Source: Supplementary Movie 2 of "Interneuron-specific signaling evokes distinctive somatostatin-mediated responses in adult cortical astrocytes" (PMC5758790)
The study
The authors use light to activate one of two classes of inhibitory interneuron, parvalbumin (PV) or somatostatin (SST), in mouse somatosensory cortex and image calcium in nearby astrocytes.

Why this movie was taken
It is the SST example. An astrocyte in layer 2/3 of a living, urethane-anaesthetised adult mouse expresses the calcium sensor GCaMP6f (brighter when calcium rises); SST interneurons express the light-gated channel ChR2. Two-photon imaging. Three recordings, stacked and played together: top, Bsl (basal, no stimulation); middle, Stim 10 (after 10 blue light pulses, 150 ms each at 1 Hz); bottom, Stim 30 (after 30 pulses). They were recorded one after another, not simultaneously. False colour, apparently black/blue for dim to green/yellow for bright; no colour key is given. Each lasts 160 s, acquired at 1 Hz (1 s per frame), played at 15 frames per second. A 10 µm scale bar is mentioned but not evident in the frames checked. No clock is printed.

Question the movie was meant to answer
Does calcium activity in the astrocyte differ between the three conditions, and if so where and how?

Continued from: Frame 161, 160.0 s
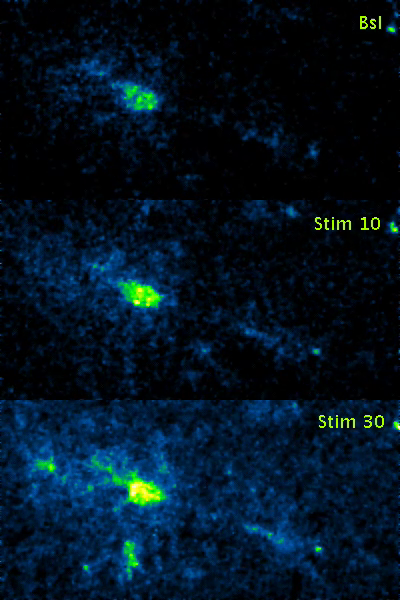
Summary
The astrocyte signals through calcium microdomains: short stretches of process that probably release calcium from IP3-receptor stores, then clear it by uptake and extrusion. Membrane entry could contribute. The display is smoothed over several seconds, so the common 8 to 12 s appearance of events is largely set by that; only longer episodes have a readable duration. No somatic surge or travelling front was seen.

In Stim 30, a distal network was fullest at 6 to 9 s, then fragmented. Activity moved to a curved process beside the soma (near 12 and 31 s), a hooked process on its other side (54 to 59 s), the long process across the soma (60 to 67 s) and a process separated from the soma, which stayed raised from about 70 s to the end. A distal spot bright for the first 40 s fired again at 142 to 156 s.

In Stim 10, one spot stayed lit for about 90 s, its neighbour restarted near 15 to 20 s, a patch stayed raised with fluctuations from about 50 s, and a distal arc appeared at 91 to 96 s. Bsl was dimmer but not silent: several sites were active at about 52 to 80 s and the long process at 92 to 104 s. From about 106 s Bsl repeats its own opening, so it holds only 106 s of independent recording.

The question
Partly. Calcium activity differs mainly in the processes. Over the first 106 s, the area raised above each recording's own baseline was roughly twice as large in Stim 10, and about three times in Stim 30, as at Bsl, but the number of separate events did not clearly increase. The frames at 9 and 79 s show the contrast best; those near 60 s show Bsl at its most active. The Stim 30 soma is also brighter, but from the first frame and without surging.

This is consistent with SST activity recruiting more of the cell, and in visual cortex slices SST stimulation does raise microdomain activity through GABA-B receptors and IP3R2 (PMC9102536). This movie does not establish cause. It is one cell recorded in sequence, Bsl is shorter, and Stim 30 has a higher signal everywhere. Baseline-corrected event counts on unsmoothed data, repeated cells and light-only controls are needed.

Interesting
1. Some sites are reused. The curved process fired near 8 and 25 s and weakly later, the hook near 50 and 98 s, the distal spot after about 100 s of near silence, and the short strand's site lit twice in both stimulated recordings. These may be fixed hotspots, but their intervals differ too much to infer a refractory period. I am confident about reuse. Map sites over longer recordings and test IP3R2 knockouts.

2. The process separated from the soma stayed raised for some 90 s in Stim 30, and a spot in the matching place for some 90 s in Stim 10, while other sites cleared quickly. Clearance or synaptic drive may vary along the cell. The persistence is clear, its cause uncertain. Compare SERCA block with GABA-B or somatostatin receptor block, with a calcium-insensitive marker to exclude focal drift.

3. Diffuse signal is raised across the Stim 30 field from first frame to last, including corners far from this cell, and is intermediate in Stim 10. It could be calcium in unresolved processes of neighbouring astrocytes, but a detection or display offset would do the same. Confidence is low. Randomise stimulus order, add a reference fluorophore and follow recovery for minutes.

